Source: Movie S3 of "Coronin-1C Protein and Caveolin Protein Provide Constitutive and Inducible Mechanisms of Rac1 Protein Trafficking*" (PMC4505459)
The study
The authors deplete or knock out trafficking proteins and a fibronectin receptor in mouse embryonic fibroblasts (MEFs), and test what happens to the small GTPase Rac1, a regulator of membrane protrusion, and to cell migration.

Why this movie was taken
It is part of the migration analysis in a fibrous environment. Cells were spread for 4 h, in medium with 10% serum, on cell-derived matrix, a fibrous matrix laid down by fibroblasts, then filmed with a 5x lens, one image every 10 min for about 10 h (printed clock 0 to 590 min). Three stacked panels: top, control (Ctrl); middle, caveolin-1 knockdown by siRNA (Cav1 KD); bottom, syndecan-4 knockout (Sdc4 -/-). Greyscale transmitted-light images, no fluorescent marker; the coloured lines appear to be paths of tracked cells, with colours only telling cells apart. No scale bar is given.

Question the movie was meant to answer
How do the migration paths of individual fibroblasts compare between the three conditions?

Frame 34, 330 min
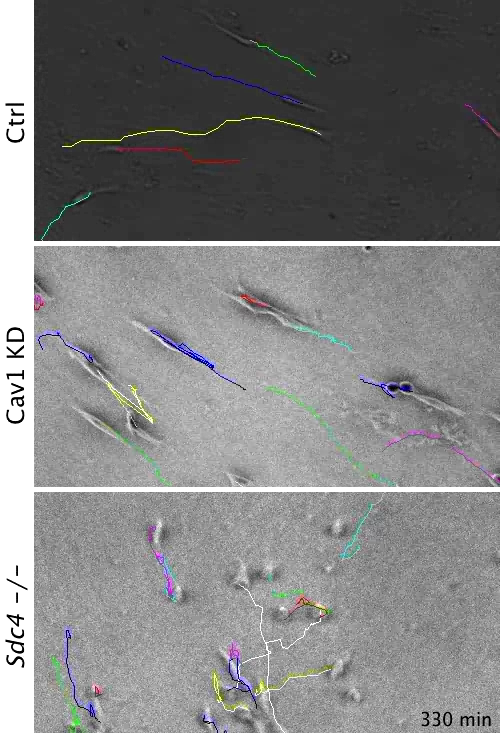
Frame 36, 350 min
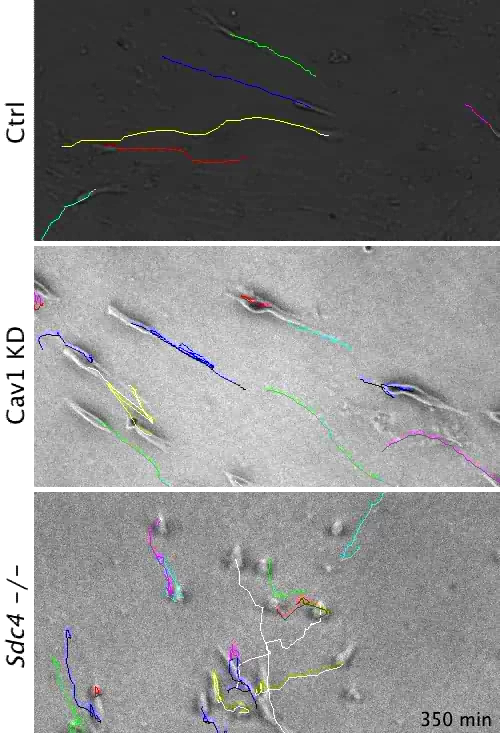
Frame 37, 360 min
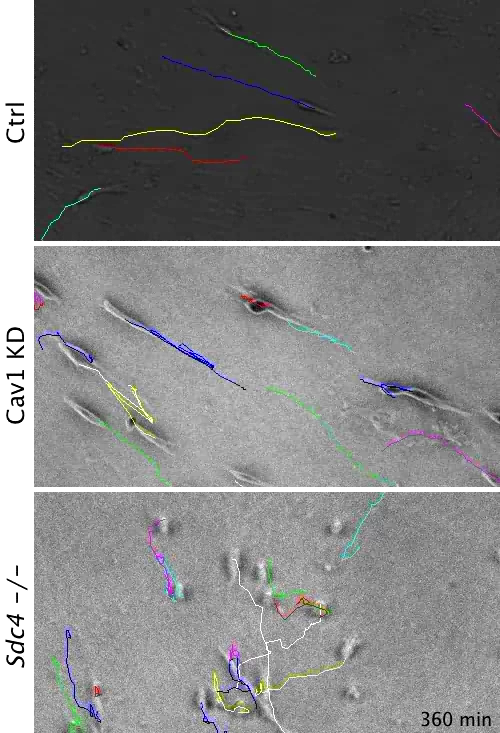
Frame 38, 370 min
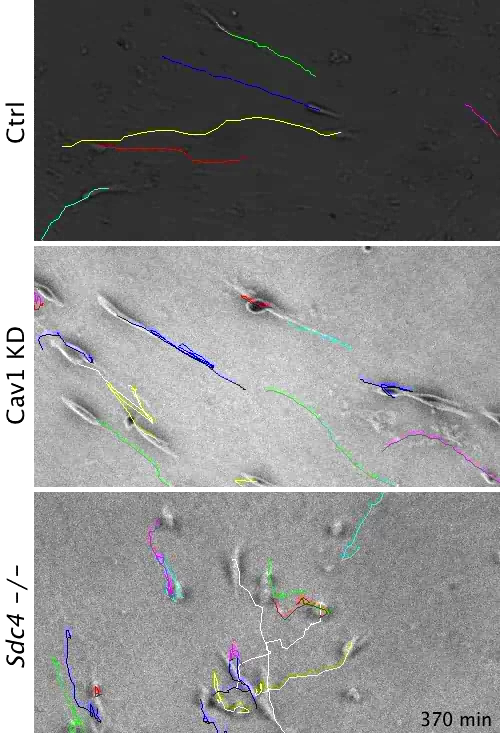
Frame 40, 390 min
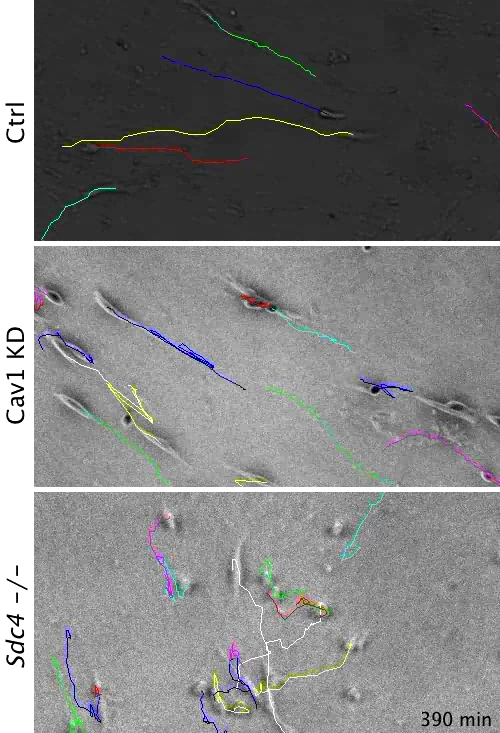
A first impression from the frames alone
A syndecan-4-null cell makes a smooth U-turn, unlike the end-to-end reversals of depleted and control cells. Seen: this path climbs, bends around an arc and comes back down beside its outward line, while the reversing caveolin-1-depleted and control cells go back almost on the same line. The arc appears away from the dense cluster, so crowding is a weaker explanation. Inference: there may be two kinds of reorientation, lateral rotation of one front in the null cell and exchange of opposite fronts in the others. A simple directionality ratio would score both as low persistence and hide the difference.

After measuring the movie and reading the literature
Syndecan-4-null cell loops back; paper already reports this
One newly divided fibroblast lacking syndecan-4 bends round and comes back along a parallel path; whether it truly rotates or swaps its ends cannot be settled at this resolution, and the paper already reports and measures high-curvature paths in these cells as different from the back-and-forth shunting of caveolin-depleted cells.

First, what could not be tested: there is no Rac1 signal, no resolved matrix, no syndecan-4 rescue, and no control daughters to compare. Cause and mechanism are therefore untested here.

What is seen is one cell. In the syndecan-4-null panel it climbs, bends right and comes down on a parallel line about one body length away, with no drift of the field. The body moves as well as the drawn line, so the loop is real. It is 1 of about 15 null tracks with an open out-and-back loop.

Whether it is a smooth U-turn is doubtful. The line bends by about 30 degrees at three vertices and then by about 90 degrees at the apex. Body positions agree, with one large turn in one window, but with reading error that turn could be as small as 34 degrees, and jumps of 11-13 pixels occur elsewhere. The long axis is near vertical in 14 of 16 frames, though in the decisive frame, f42, the body is nearly round and reads 48 degrees off. An exchange of ends fits a little better than one front steering round, but a quick rotation between 10-minute frames is not excluded.

The contrast with the other panels is also softer than described. One control cell returns beside its outward path and one caveolin-depleted cell hooks through a similar angle; another caveolin-depleted cell does switch straight back.

The first reader's entry does not mention division. This spindle rounds at f20-24 and splits at f26-28; the looping cell is the upper daughter, 40 to 60 minutes old. The authors say they tracked non-dividing cells, so it should not represent their measured population. Division alone is a rival, though none of three caveolin-depleted divisions produced an open loop; those are few and lie on a different field.

The general idea is the paper's own. Persistence falls in both conditions while the modes differ: high curvature in nulls, shunting along fibres after caveolin depletion. Track curvature separates them, about twice control in nulls, over 100 cells per condition. The group's 2014 paper had already drawn the contrast with RCC2 and coronin-1C, and showed that reducing Rac1 in null cells lowers curvature. Fig. 9 adds only a schematic, and Movie S4 has no null cells.

What is left as new is an anecdote: one null daughter looping after division. I score it low.

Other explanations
(a) Re-polarisation after division alone, independent of genotype, about 0.25: for, division 40-60 min before the arc and sister nearby; against, 0 of 3 Cav1 KD divisions looped, few and on a different field. Control daughters: none usable, as the control blue cell shows a pair only at f60. (b) Matrix-guided or weakly aligned matrix, about 0.1: for, null-panel texture coherence 0.19 against 0.48 in control, which would allow off-axis movement; against, no curved strand visible, matrix made by wild-type cells. The map is contaminated by cells, lines and compression (the control panel is blocky; the Cav1 value of 0.69 includes an edge artefact), so this stays open. (c) Tracking artefact: under 0.05 for the loop, since the body moves too, but drawing in steps with lag affects the apparent smoothness or sharpness. (d) Neighbour contact: no neighbour at the apex, sister 40+ px below at the turn; under 0.05. First reader's mechanism, lateral rotation of one front: not demonstrated; body axis argues mildly against it but the decisive frame f42 is unreadable.

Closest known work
Nearest is PMC4505459 (source, passages opened): same contrast of modes and same point that persistence hides it and curvature shows it; differs only in not describing this cell. PMC4179493 (opened, passages): Sdc4 -/- MEFs on the same kind of matrix move randomly with almost double curvature, RCC2/Coro1C knockdowns shunt; lowering Rac1 in Sdc4 -/- cells gives low curvature like Coro1C knockdown; no Cav1 or single U-turns. PMC7037462 (opened, passages): syndecan-4 knockdown lowers persistence and abolishes polarised Tiam1 in myoblasts. PMC8268284 (review, opened, passages): null fibroblasts migrate randomly through delocalised Rac1. Searches on turning modes and on daughters listed nothing closer. Left as new: only the anecdote of one post-division loop.

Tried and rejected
Automatic segmentation: fails or is doubtful at f42-44 and biased by the coloured line, so hand-read positions with an error test were added. My earlier stronger reading, that the body did not rotate and the turn was an end swap, is withdrawn to 'favoured weakly'. Matrix orientation map too contaminated for fibres. Turning angles of lines are from hand-digitised vertices. Drift rejected. No scale bar, so no microns.

